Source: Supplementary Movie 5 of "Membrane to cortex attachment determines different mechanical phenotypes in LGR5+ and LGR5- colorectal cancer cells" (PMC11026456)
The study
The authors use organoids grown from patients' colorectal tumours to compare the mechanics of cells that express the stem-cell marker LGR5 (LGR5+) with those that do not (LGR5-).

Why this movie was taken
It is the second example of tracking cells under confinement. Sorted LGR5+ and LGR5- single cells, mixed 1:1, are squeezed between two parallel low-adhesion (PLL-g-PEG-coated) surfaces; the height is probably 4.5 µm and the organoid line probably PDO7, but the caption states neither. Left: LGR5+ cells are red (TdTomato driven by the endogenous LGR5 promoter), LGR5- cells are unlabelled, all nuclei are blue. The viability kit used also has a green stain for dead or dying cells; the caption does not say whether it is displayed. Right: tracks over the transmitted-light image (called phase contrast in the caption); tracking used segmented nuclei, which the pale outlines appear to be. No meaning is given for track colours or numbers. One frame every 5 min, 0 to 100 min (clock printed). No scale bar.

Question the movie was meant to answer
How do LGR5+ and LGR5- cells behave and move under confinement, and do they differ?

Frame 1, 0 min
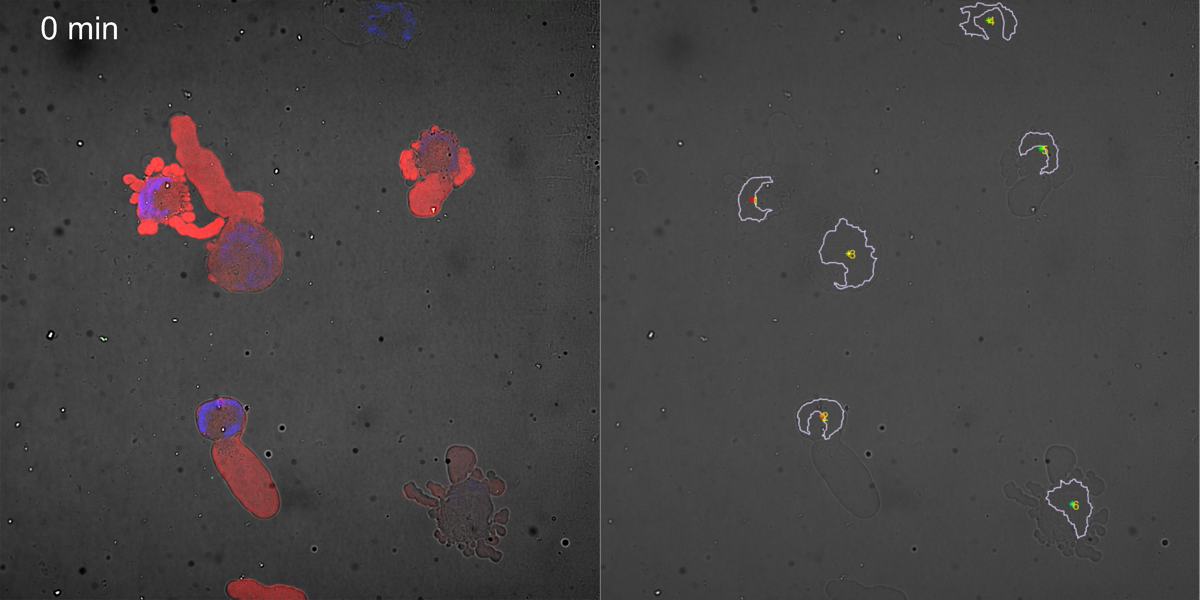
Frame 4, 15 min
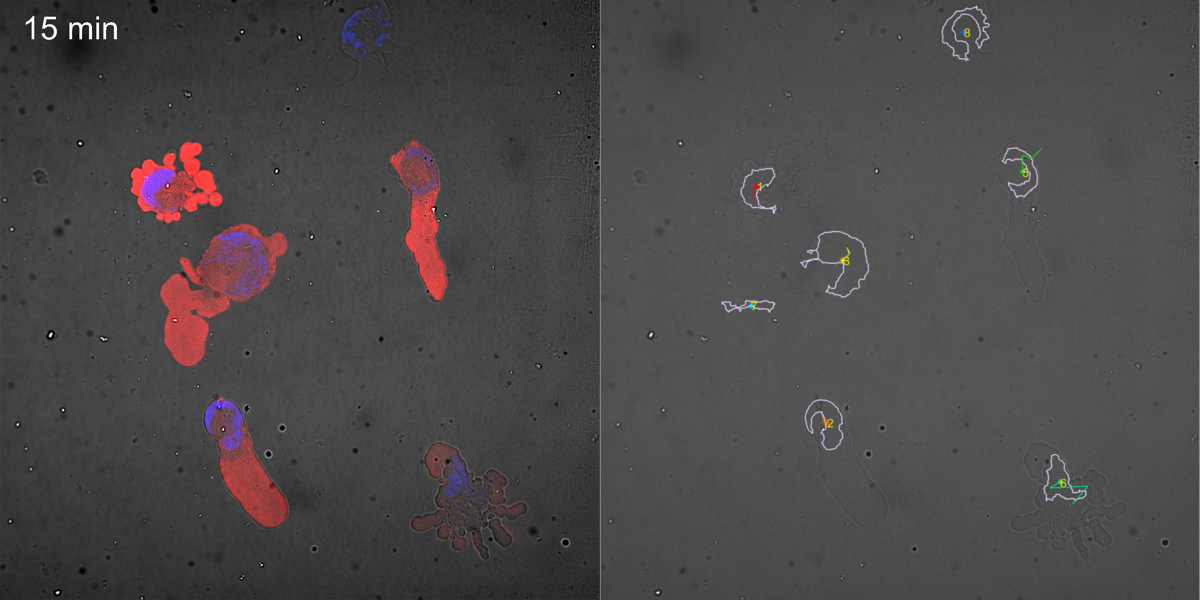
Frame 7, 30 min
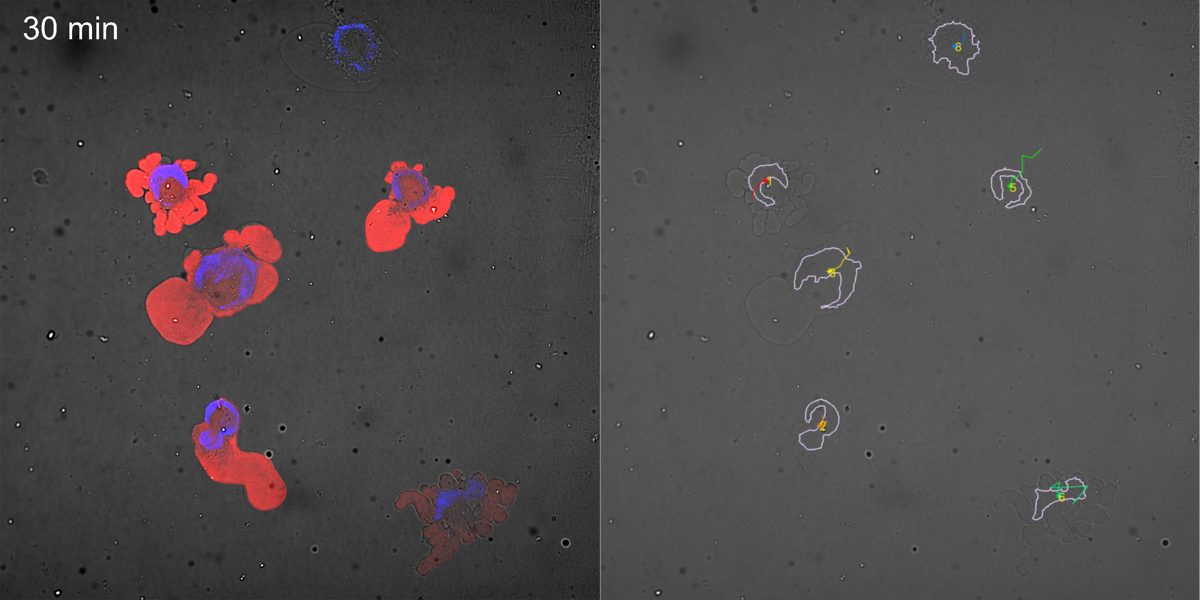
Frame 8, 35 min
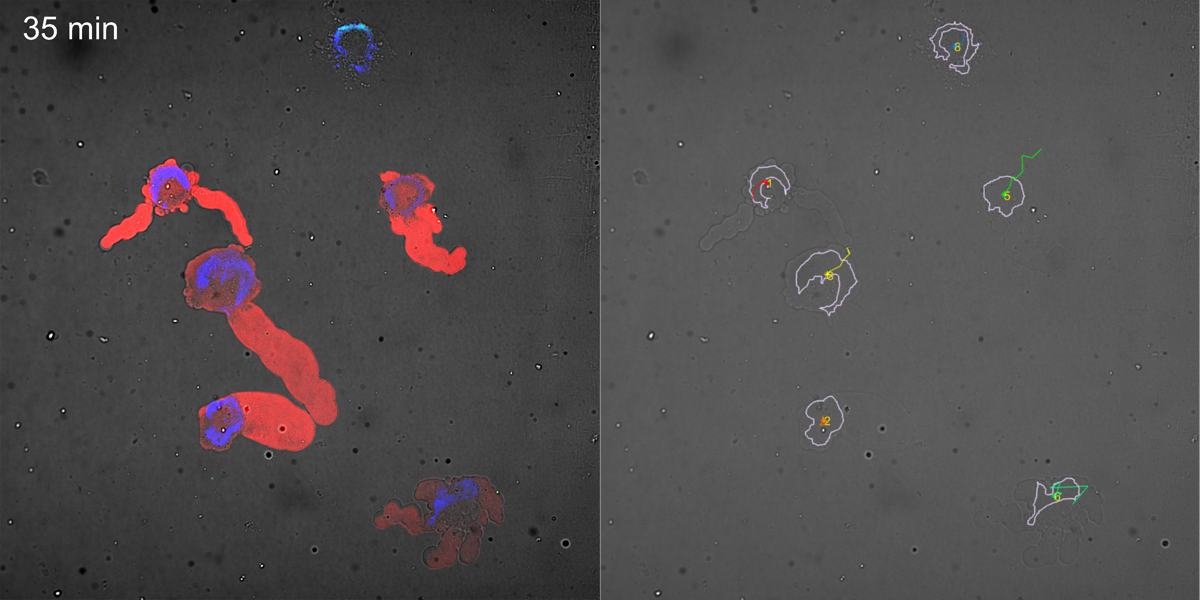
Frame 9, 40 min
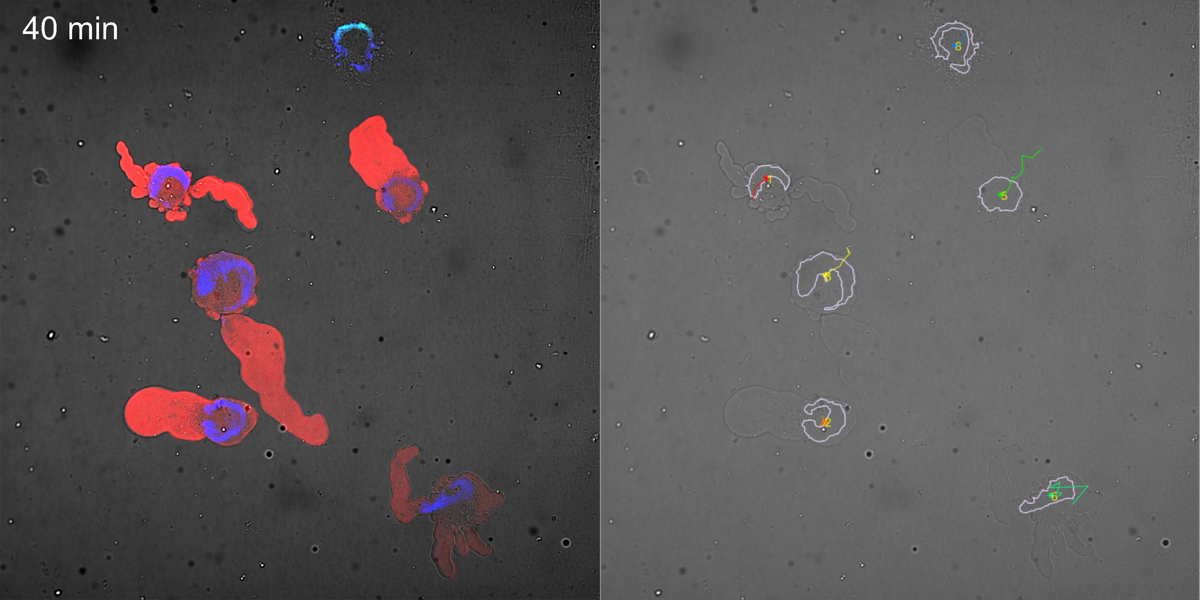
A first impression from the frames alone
Nuclei look like rings or C-shapes around a granular or hollow centre. Seen: nuclear stain often forms a C. In the far cell (85 to 95 min), the edge cell (80 to 100 min) and the lower cell (65 to 100 min) it is close to a closed ring. The centre is granular with weak TdTomato in some cells and looks empty in the edge cell. Inference: confinement may press the nucleus around an organelle or centrosome cluster, indent it through its full depth, or even give a true perforation. Established: ring-shaped nuclei occur in some cell types and after some mitotic defects, so a pre-existing tumour trait is an alternative. A rim-bright optical section is another.

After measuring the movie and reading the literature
Squeezed tumour cells' nuclei curl around granular cytoplasm
In one movie of squeezed colon-tumour cells, all six measured living nuclei form a C, coil or ring around granular cytoplasm, and in two of them an open C was seen to become a ring, but no test here shows that squeezing causes it or that any ring is a true hole.

The decisive tests are missing: no live unconfined cells with stained nuclei, no release from squeezing, no z-stack and no lamin or organelle label. What causes the shape, and whether it spans the cell's full height, stays open.

What is seen is clear. Suspended cells about 9 µm wide are squeezed, probably to 4.5 µm. In this movie 6 of 6 measured live cells have a nucleus shaped as a C, coil or ring. The enclosed pocket holds almost no DNA dye (0.00-0.09 of the wall), but it is not hollow. In five cells TdTomato is higher there than in the wall in 98 of 100 cell-frames, and transmitted-light texture in 91 of 100. Some pockets in movies 3 and 11 contain vacuoles. Granular cytoplasm seems to lie where a round nucleus would have its centre. A thin nuclear floor below the plane remains possible.

Are they rings? A strict closed-loop test says: lower cell open for 9 frames, then closed in all 12 later ones; edge cell closed in 7 of 7; far cell weakly closed in 6 of 21 and open again at the end; central and compact cells, no credible loop. So 2 of 5 tested cells change from C to loop and 1 reopens. A C whose arms meet explains this most simply, and the edge cell's wall keeps a weak side. But the lower and edge loops persist, so fusion or a true hole is not excluded there.

Does squeezing do it? The record is mixed. Cs are already there at 0 min. In movie 3 one LGR5+ nucleus deepens, one LGR5- nucleus gets shallower, another deepens, and a filled one stays filled. Strict Cs are a minority elsewhere: 3 of 23, 2 of 13 and 2 of 8 objects. They occur in LGR5- cells and in one cell without blebs. Unconfined organoid nuclei in Fig. 1a look filled, which hints at, but does not show, a role for squeezing.

The paper pictures crescents and one rim-bright nucleus in Figs 2f and 2h and bent nuclei in a second organoid line in Supplementary Fig. 3d, without comment in the passages read. Doughnut nuclei with cytoplasm in the void are a known chromosomal-instability mark (PMC10822581). What is left as new is small: the live change from C to loop in two cells, reopening in one. It is a new case of a known kind, worth a z-stack with lamin and organelle labels before squeezing and after release.

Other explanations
1. Bright rim or cup with a thin nuclear floor out of the plane (about 10-15%). For: single plane. Against: pocket blue near 0, more TdTomato and granules in the pocket, filled nuclei imaged as filled in the same setup.
2. True through-hole, toroidal nucleus, in at least one cell (about 15%). For: edge loop 7 of 7, lower loop 12 of 12 after closing. Against: edge wall keeps a weak point, 0.35-0.58 of median on the same side in all 7 frames; lower was an open C in 9 of 9 earlier frames; far reopens.
3. Pre-existing lobed or toroidal nuclei from tumour or mitotic history (about 25% as a major contributor; not exclusive of the best reading). For: C already at 0 min; only a minority of nuclei in other movies; toroidal nuclei occur in many cell lines. Against: Fig. 1a unconfined organoid nuclei look filled at figure resolution.
4. Cell death (under 5% for the six). The top LGR5- cell turns cyan with a C-shaped nucleus, but the six stay without the cyan signal.
5. Display or colour artefact (under 5%). Late blue is close to saturation; red leakage is about 0.
Probabilities overlap.

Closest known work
Nearest opened: PMC10822581. Toroidal nuclei, doughnut-shaped with a void holding cytosolic components, in 80% of screened cell lines, a chromosomal-instability marker. Same: dye-free void with cytoplasm. Left as new: live C-to-loop change in 2 cells within 100 min and reopening in 1; the passages read do not cover confinement.
PMC6590062 (opened): vimentin rings strongly deform nuclei during re-adhesion. Same: deformation by an internal structure. Differs: adherent RPE1 cells; no ring-shaped nucleus in passages read.
PMC4328143 (opened): stable-bleb migration; the word search gave no nuclear-shape result.
PMC9376816 (abstract only): nuclei bypass slender obstacles with deep local invaginations; external indenter there.
PMC4522647, PMC8253594 (listing only): leader-bleb migration under confinement; nuclear shape not checked.

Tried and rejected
- My first draft said rings generally open and close, and gave 119 of 121 for TdTomato. The count is 98 of 100, and the strict loop test shows reopening only in the far cell. Repeated opening of the lower cell is withdrawn: its weakest wall dips after frame 10 (0.35 at frame 12; loop level 0.10 at frame 14) but the loop stays closed.
- Angular coverage as proof of closure: rejected, it counts overlapping arms.
- Enclosed-hole area at one threshold: flickers.
- Polarised blebbing as requirement: rejected, one rounded bleb-free LGR5- cell in movie 2 has a C.
- LGR5+ specificity: rejected, LGR5- cells have C nuclei.
- Deepening under confinement as a rule: rejected, one of three followed C-forming nuclei in movie 3 became shallower.
- Object counts in a check include edge-cut and touching nuclei and are rough.
- Literature searches found no confinement-made ring nucleus, within an openly licensed title-and-abstract index only.

